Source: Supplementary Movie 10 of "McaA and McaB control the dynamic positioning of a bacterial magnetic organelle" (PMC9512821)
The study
Magnetospirillum magneticum AMB-1 makes magnetosomes, membrane compartments that hold magnetic crystals and are arranged in chains. The authors delete genes from a genomic region called the magnetotaxis islet, including mcaA and mcaB, and test what they do in chain organisation.

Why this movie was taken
It is the long time-lapse of live ∆mcaA cells; similar films were made of other deletion strains. Cells express Mms6-GFP (green), which labels magnetosomes, specifically those containing crystals. Left panel ("Merged"): GFP over bright-field (grey). Right panel ("GFP"): GFP alone. Cells lie under a gellan gum pad in growth medium at 28 °C and about 10% oxygen, imaged with inclined laser illumination (HILO). The printed clock (hours:minutes) runs from 00:00 to 08:30 over 171 frames, about 3 min per frame; the supplement says 1 min, but the methods say 2 or 3 min. No scale bar is visible in the frames supplied.

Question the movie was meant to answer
In cells lacking mcaA, where are the labelled magnetosomes, and does their position change or stay the same as cells grow and divide over several hours?

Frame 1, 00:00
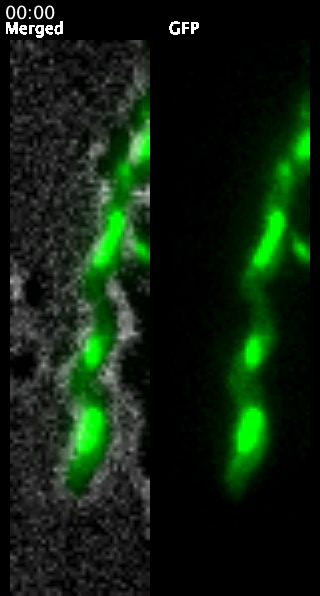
Magnetospirillum magneticum AMB-1 is a spiral bacterium that makes a compass from magnetosomes, inner-membrane compartments in which magnetite crystals grow. From other work, these line up along the cell's long axis, with the actin-like protein MamK and partners such as MamJ organising the chain, so that their magnetic moments add up and the swimming cell aligns with Earth's field. Growth and division challenge this order, because the chain must stay positioned and be shared between daughters. The film asks whether crystal-bearing magnetosomes, reported by Mms6-GFP, hold their places over hours without McaA.

At the start, the labelled magnetosomes are concentrated in separate stretches along a wavy, spiral body: an elongated upper group, a small middle focus and a broad lower group set back from the visible tip. Each stretch probably contains several magnetosomes, too close together to resolve here. Weaker fluorescence between them fills the body outline, probably Mms6-GFP not concentrated on crystal-bearing magnetosomes, plus out-of-focus light. The body may be one long cell or two or more end to end, as no septum is clear, so the gaps between groups could lie within a cell or between cells. Neighbouring cells contribute the signal at the upper right. Movement cannot be judged yet.

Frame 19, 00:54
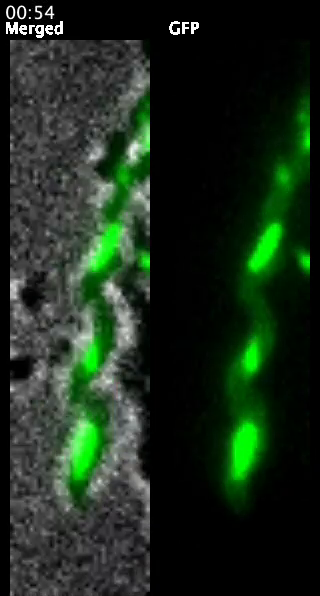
The bacterium appears to be growing while its crystal-bearing magnetosomes stay in the same three groups, in the same order. The lower tip advances gradually, and the lower group travels with it. The upper and middle groups shift only slightly, little more than nearby background features, and keep almost the same spacing. The widening is therefore local, between the middle and lower groups, where the body lengthens and its weak Mms6-GFP signal thins at a bend.

The simplest reading is that new envelope added in this stretch carries the lower group along, with no magnetosome needing to travel through the cytoplasm. The thinning could be an early division site or a boundary already present between two cells, but a bend passing out of focus would look similar. The lower group also becomes somewhat longer, perhaps because its unresolved magnetosomes spread or the body tilts. No group splits, merges or crosses a gap, so without McaA the groups hold together over this first hour, though individual magnetosomes could still shift within them.

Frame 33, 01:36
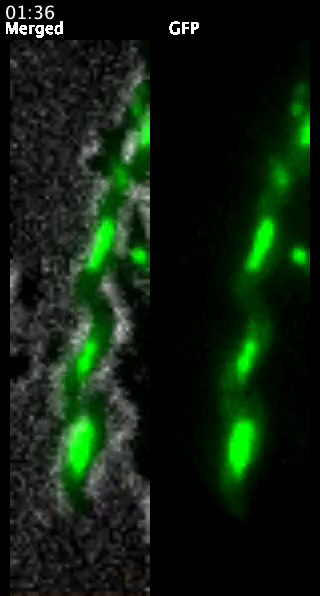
The crystal-bearing magnetosomes keep their places over these 42 minutes. The upper, middle and lower groups move only slightly sideways, together with nearby background features, so this is drift of the field rather than transport inside the cell. Their order is unchanged, and no group merges or splits lastingly.

The gap between the middle and lower groups stops widening and may even shorten slightly, which weakens my earlier idea of steady envelope growth there; a change in the body's bend or tilt could explain part of that first shift. The weakly fluorescent tip now extends slightly farther beyond the lower group, consistent with slow elongation that leaves these magnetosomes behind, though a change in focus could also reveal more of the tip.

The middle group looks longer and narrower by the end, but its length fluctuates along the way, so spreading of its magnetosomes is uncertain. Without McaA, separated groups therefore still seem to be held in place, probably by remaining chain-organising proteins such as MamK, though this film does not show them. No division is visible.

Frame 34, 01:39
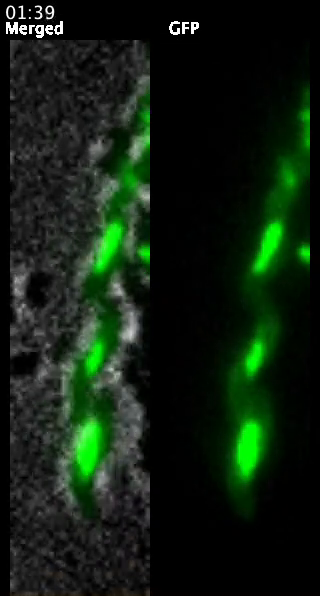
The crystal-bearing magnetosomes do not visibly rearrange in these three minutes. All three groups shift sideways together by nearly the same amount, as do the neighbouring cell's focus and the dark background features, so the field or pad has drifted and nothing has been transported inside the cell. The spacing between groups and the distance from the lower group to the weakly fluorescent tip are essentially unchanged, as expected if growth is too slow to show over so short a step.

The middle group looks shorter and more compact again, so its longer shape at 01:36 was probably a passing change in focus or tilt rather than lasting spread of its magnetosomes. The weak Mms6-GFP signal still runs around the bend between the middle and lower groups, with no clear septum there. Without McaA, the separate groups keep their positions relative to the body, though one short interval adds little to the case for long-term anchoring.

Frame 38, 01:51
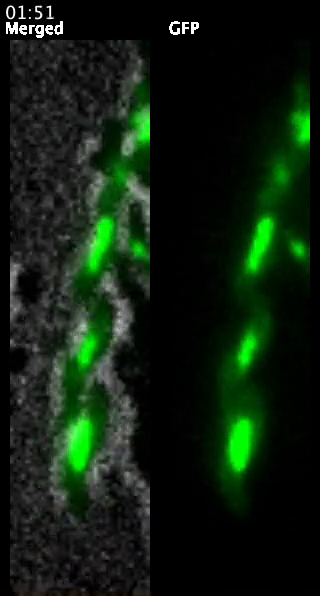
The crystal-bearing magnetosomes stay in their separate groups through these 12 minutes, in the same order and with no exchange between them. The upper and lower groups move sideways by about as much as the dark background features, so most of this motion is again drift. The drift also brings more of the neighbouring cells' signal into view. A dimmer focus above the upper group keeps its place too, though it could belong to an overlapping cell.

The middle group ends slightly nearer the upper one, but the shift is barely larger than the frame-to-frame variation. It could be a small local slide of a loosely held group or a slight tilt of the spiral body, and only continued movement would point to sliding.

The lower tip hardly advances relative to its group. Weak Mms6-GFP signal still follows the bend between the middle and lower groups, and the bright-field notch there fits a helical turn as well as a constriction, so division is not established.

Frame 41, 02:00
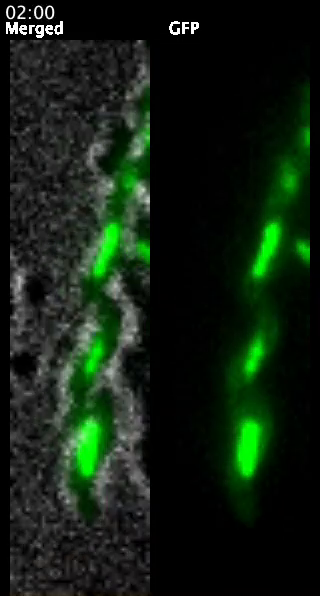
The crystal-bearing magnetosomes stay in the same separate groups over these nine minutes, and nothing crosses the gaps between them. The upper and lower groups move with the background features, so most of the shift is again drift.

The middle group ends slightly farther from the upper group and nearer the lower one, reversing the small approach I noted by 01:51. This weakens the idea of directed sliding. It fits better with a loosely held group jiggling around one position, or with small changes in the tilt of the spiral body.

The cell shows no clear elongation, as the body outline beyond the lower group hardly changes. The body looks narrower just below the upper group, but weak Mms6-GFP signal continues around this turn, so a helical bend explains it as well as division does. Without McaA, the groups still hold their places, apparently without needing continuous magnetosome chains between them.

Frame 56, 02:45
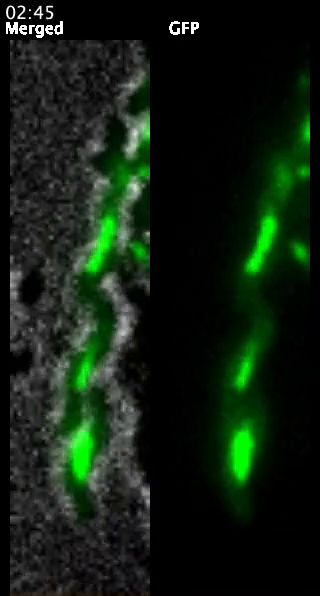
The middle magnetosome group is moving away from the upper one, the clearest positional change so far. Their gap widens gradually, by about a quarter and by more than the background drift. The lower group also ends slightly nearer the tip. Order is kept, with no clear merging or splitting.

The body beside the middle group now looks like two cells rather than one helical bend. From about 02:15 the part holding the middle group and the part holding the lower group end side by side, with a bright seam between them. Probably these are poles of already divided cells slipping past each other as they lengthen under the pad. Growth of the middle cell could then carry its group tipward without advancing the far tip, which hardly moves. Sliding within the cell, or slight rotation of the spiral, could produce the same shift. This weakens my 02:00 reading that the middle group merely jiggled around one position.

The lower group looks slightly shorter, mainly because its upper edge retreats, perhaps through tighter packing or tilt. Without McaA, the groups remain distinct, but their spacing is not rigidly fixed.

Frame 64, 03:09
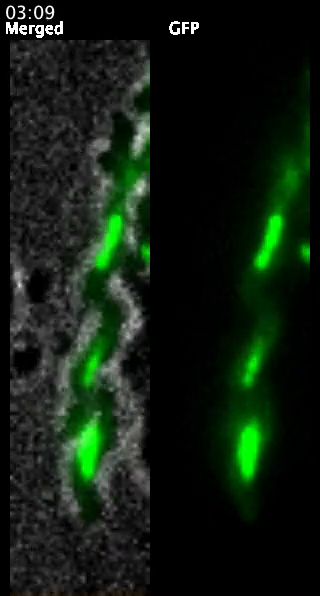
The crystal-bearing magnetosomes hold their new arrangement: the upper-to-middle gap that widened by 02:45 neither grows further nor closes over these 24 minutes. All three groups move sideways by nearly the same amount as the dark background features, and the same drift carries neighbouring cells' foci out of view. The middle group's earlier displacement therefore looks like a limited shift that has stopped, whether it was a short slide, a movement of its cell or a tilt of the spiral. Continuous tipward transport is not supported.

The lower group keeps its distance from the tip, and the tip does not measurably advance, so this interval barely tests whether growth separates the groups. The two ends lying side by side between the middle and lower groups persist, with a bright seam between them, so these groups probably lie in different cells. Weak Mms6-GFP signal still spans the seam, as expected if the overlapping ends are not resolved. Without McaA, the groups remain positionally stable here, probably through attachments to remaining chain-organising proteins that this film does not label.

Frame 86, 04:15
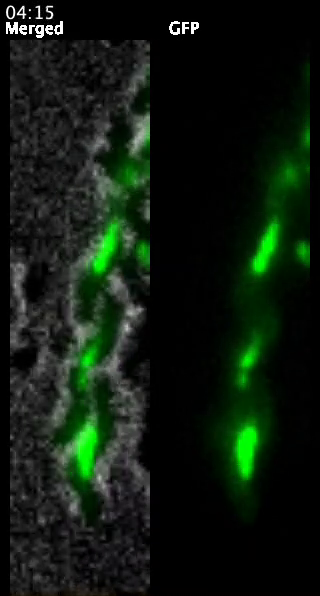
The body now looks like separate cells at a second place. Between the upper and middle groups, the smooth bend seen at 03:09 gradually becomes two offset ends lying side by side, with a bright-field boundary between them by 04:15. This matches the overlap already seen between the middle and lower groups. Probably these are poles of divided cells pushed past each other as they lengthen in the confined space under the pad, though a bend tilting out of focus remains possible. If so, each magnetosome group belongs to a different cell, and the 02:45 gap change could have been cells lengthening or shifting rather than magnetosomes sliding.

The middle group resolves into a larger focus and a smaller one toward the lower group from about 04:03. Its overall span hardly changes, so the group may be starting to come apart, or a tilt may be revealing a gap already present. The lower group stays in place, while the upper group shifts slightly toward the middle one late in the interval. Without McaA the crystal-bearing magnetosomes keep their broad positions while the cell bodies rearrange around them.

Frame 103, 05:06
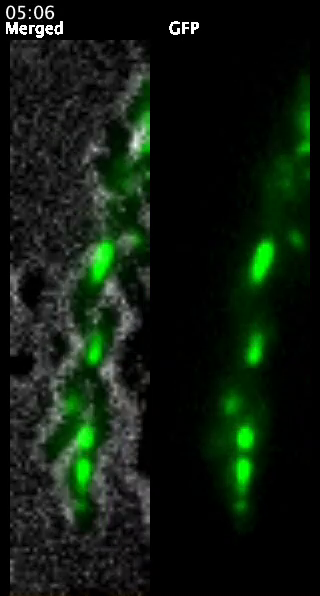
Two magnetosome groups divide, first the middle one and then the lower. The smaller middle focus draws clear of the larger within three minutes, between 04:21 and 04:24. By about 04:36 it has moved into a body arm beside the lower cell, where it largely stays. The arm looks like the far end of the middle cell, so the simplest reading is that this cell's group has split unequally and the smaller part is moving along the cell, though overlapping cells could look similar.

The lower group stays intact until about 04:48, shows two bright foci by 04:57, and has a wider dark gap by 05:06. The break falls roughly midway along the cell that seems to hold it, so the cell may be sharing its chain before division, but no clear constriction is visible there. Rotation revealing a gap already present would look similar. A dim focus nearer the tip, visible from about 04:30, could be a few displaced magnetosomes or ones coming into focus.

As the lower group parts, the larger middle focus steps back toward the upper group and the tip advances slightly, as if neighbouring cells were pushing each other. The upper group looks shorter, through packing or tilt. Without McaA, positions are stable for hours, then change in short steps.

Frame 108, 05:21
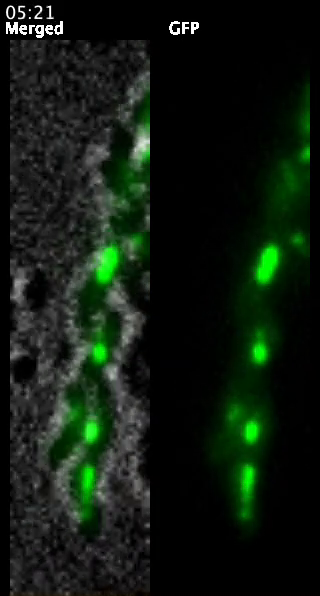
The two halves of the lower magnetosome group are now moving apart, strengthening the 05:06 reading that it truly split. The gap between them widens progressively from about 05:09 to 05:18, then levels off. The upper half moves back toward the middle group while the lower half shifts slightly tipward, so drift cannot explain the separation. Rotation is now a weaker explanation, as it would have to mimic this steady, opposed motion.

Envelope growth between the halves could carry them apart, as could sliding within the cell. The tip barely advances, so growth would mainly have to push the upper part of the cell past its neighbours. Partitioning of the chain before division is still possible, but no clear constriction separates the halves.

The lower half now nearly joins the dim tipward focus, perhaps as its magnetosomes spread or come into focus. The middle group looks more compact, while the upper holds its place. Without McaA, subgroups stay cohesive even as their spacing changes.

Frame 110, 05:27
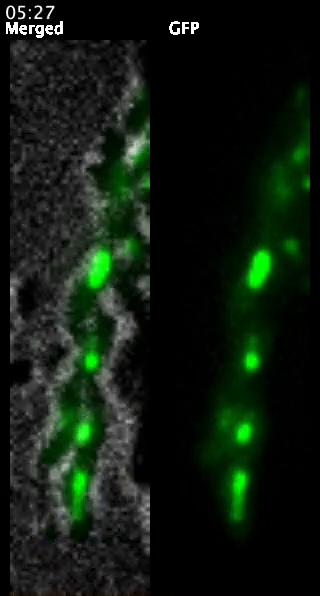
The two halves of the split lower magnetosome group draw slightly farther apart, so the levelling off I noted at 05:21 was only a pause. Against the drift shared with background features, the upper half edges back toward the middle group, while the inner edge of the tipward half retreats toward the tip. The cell tip does not clearly advance, so local sliding or tighter packing of magnetosomes explains the tipward change better than growth there. The dim focus near the tip has now merged into one continuous streak with this half, as if these magnetosomes had rejoined a short chain.

The middle group makes a small tipward step, mostly in the first three minutes, then stops. Because it probably lies in an overlapping cell, this could be that cell slipping past its neighbour. No constriction appears between the separated halves, so partitioning before division remains a guess. Without McaA, the subgroups stay compact while their spacing shifts in small steps.

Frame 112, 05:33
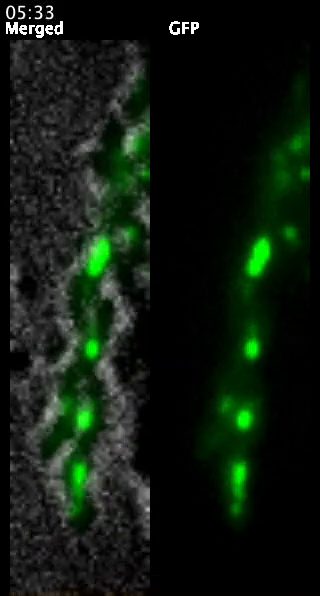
The crystal-bearing magnetosomes mostly hold their arrangement over these six minutes. The upper and middle groups move together, as does a neighbouring cell's focus, and their spacing barely changes. Background features shift the same way, so drift explains most of this motion. The two halves of the split lower group still draw slightly apart, at about the pace of the previous six minutes, with no constriction between them.

The clearest change is in the tipward half, whose continuous streak resolves by 05:30 into a larger focus and a dimmer one nearer the tip. That corrects my 05:27 suggestion of a rejoined chain: the merger was brief, or only apparent. Probably a few magnetosomes sit loosely beside the main subgroup, though a slight tilt could also open and close this gap.

A dim focus in the neighbouring body arm looks more compact, through clustering or better focus. Without McaA, spacing within a subgroup thus seems less stable than the broad positions of the groups.

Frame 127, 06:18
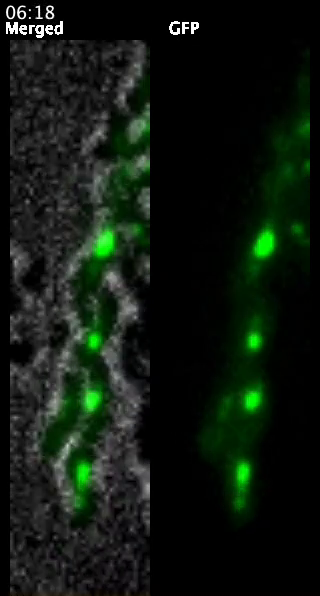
The two halves of the split lower magnetosome group continue to separate, and both of them move. Allowing for the field's drift, the upper half shifts back toward the middle group and the tipward half shifts toward the tip by a similar amount. Their gap widens by about a third, with a brief reversal near 06:03. The cell tip advances along with the tipward half, so envelope growth between the halves, pushing the two ends of the cell apart, is the simplest reading, although sliding within the cell could contribute. The upper half also passes the dim patch in the neighbouring arm, which shifts slightly the other way, as expected if the two cells slide past each other. No septum is clear, so division remains unproven.

The upper group holds its length until about 06:03, then shortens by roughly a quarter by 06:12, mainly because its lower edge retreats. Rapid compaction or spiral rotation could explain this, though defocus may contribute. The tipward half keeps its dimmer extension, whose gap opens and fades. Without McaA, the subgroups remain distinct despite slow separation.

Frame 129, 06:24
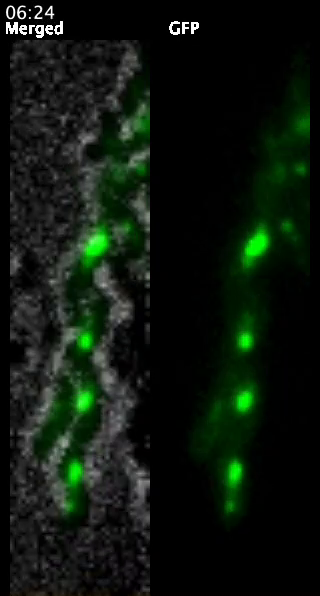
The crystal-bearing magnetosomes keep their spacing over these six minutes, so the separation of the two halves of the split lower group has paused. All the groups shift sideways by nearly the same amount, as does the neighbouring cell's focus, so this is drift. The middle group's slight tipward step at 06:21 is reversed by 06:24, as expected from jiggling or focus change rather than transport.

The upper group lengthens again, regaining a tapering lower end first seen faintly at 06:21. This weakens my 06:18 suggestion of rapid compaction: its magnetosomes more probably tilted or went out of focus with the spiral body and are now returning to view, though loosening of a flexible short chain remains possible.

The tipward half's dimmer extension now ends in a more distinct focus, consistent with a few loosely associated magnetosomes. Without McaA, the subgroups again hold their positions between short steps, and no septum is clear.

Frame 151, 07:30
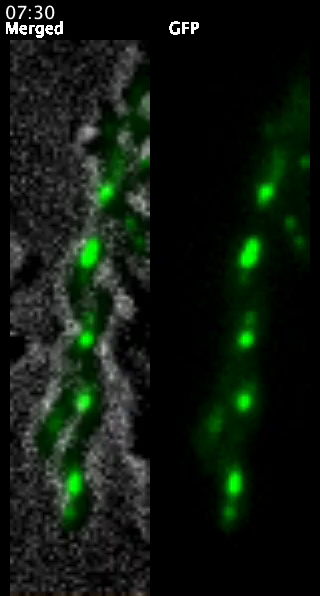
The split lower magnetosome group keeps separating, mainly because its tipward half and the cell tip advance together while the upper half shifts only slightly. The gap widens by roughly 15% by about 07:09, then levels off. Shared movement of the tip and its magnetosomes points to growth between the halves. The body there also narrows, from about 06:33, to roughly two-thirds of its width on either side. This waist could be a constriction, but a helical turn or the neighbouring arm's edge could look similar.

The focus in that arm moves tipward too, mostly by about 06:54, increasing its distance from the middle group by roughly a quarter or more. If these are parts of one split group, they are still separating.

A new bright focus appears above the upper group: faint and separate by 07:09, drawn out at 07:18, compact by 07:30. A few magnetosomes may have detached, as the upper group had a faint extension there at 06:57. However, the group loses no obvious brightness and the focus trails back toward the neighbouring cells, so a magnetosome-bearing cell sliding or tilting into focus is likelier. The upper group edges toward the middle group, probably as its cell reorients. Without McaA, subgroups stay cohesive while their spacing changes slowly.

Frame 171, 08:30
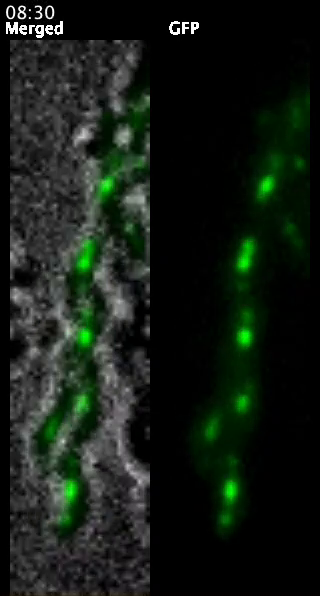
The split lower magnetosome group separates a little further: its tipward half and the cell tip again advance together, keeping their spacing, while the upper half stays nearly in place. This supports new envelope between the halves carrying the tipward magnetosomes along. The narrow waist midway between them persists, so the cell may be dividing there. A faint focus appears in this gap by 08:21, perhaps a few magnetosomes left behind or coming into focus.

The upper group narrows from about 08:00 and resolves into two touching lobes by 08:21. Its chain may be loosening, or its cell rotating. The arm focus sharpens and moves slightly farther from the middle group, as the nearby upper half dims, probably through clustering or tilt. The focus above the upper group draws away from it, supporting a separate cell.

Over 8.5 hours without McaA, crystal-bearing magnetosomes stay in compact groups that hardly move for about four hours. The middle and lower groups then each divide, and in both cases the parts move steadily apart. Growth probably does much of the spacing, but movement within the cells is not excluded, and without a clear septum inheritance through division remains unproven.

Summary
AMB-1 grows magnetite crystals in magnetosome membranes and, from other work, arranges them in chains along the MamK cytoskeleton; growth and division must share these chains between daughters. Mms6-GFP shows crystal-bearing magnetosomes in three compact groups at 00:00, which keep their order until about 04:00 while spacing shifts modestly. What first looks like one spiral is probably several cells: ends lie side by side between the middle and lower groups from about 02:15, and between the upper and middle groups by 04:15.

Then two groups split. At about 04:24 a smaller focus leaves the middle group and moves into an arm that looks like the far end of the same cell. The lower group splits from 04:57 to 05:06. In both pairs the parts keep separating until 08:30, in steps with pauses. The tip advances with the tipward lower half after about 05:33, so growth probably contributes, alongside cells sliding past one another and perhaps movement within cells. A waist lies midway between the lower halves from about 06:33, but no septum is clear.

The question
The movie answers partly. Without McaA, labelled magnetosomes lie in short, compact groups, probably one near the middle of each cell. They are nearly stationary at first (00:00, 01:51), but their positions do not stay the same: groups split and the parts move apart (05:06, 05:33, 08:30), each perhaps ending near the centre of a future daughter. In the companion wild-type film, two magnetosome groups keep nearly the same spacing for over six hours. Other work also found wild-type AMB-1 chains static before and after division [PMC5550748], whereas *M. gryphiswaldense* moves split chains from the new pole to midcell [PMC5059902]; ∆mcaA chains resemble that species', with crystals grouped at midcell [PMC13170167]. Splitting followed by recentring therefore fits, as a consequence of losing McaA. Unclear cell boundaries prevent firm measurement of position within each cell, and growth could carry the parts away.

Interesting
First, the middle group's split is unequal: the focus in the arm (05:06, 08:30) is much dimmer than its partner. If both are one cell's chain, sisters would inherit different magnetic moments. Confidence is low to moderate, because the focus can be followed from the group into the arm, but overlapping cells or defocus could mimic this. A membrane dye and tracking of isolated cells would test it.

Second, the lower halves part quickly at first and then more slowly, with pauses, as expected if a chain is cut and then pulled or carried in steps. Confidence is low to moderate, because cells under the pad also jolt one another: the middle focus and tip shifted as the lower group parted. Tracking against fixed envelope marks, with and without MamK activity, would separate these.

Third, groups become smaller and the signal roughly halves by 08:30. Growth may dilute magnetosomes faster than crystals form, since high oxygen inhibits magnetosome formation [PMC6450187]. The dimming is clear, its cause is not: bleaching, or too little new reporter to match growth, is a strong alternative. Varying laser exposure and oxygen, then counting crystals by electron microscopy, would distinguish them.

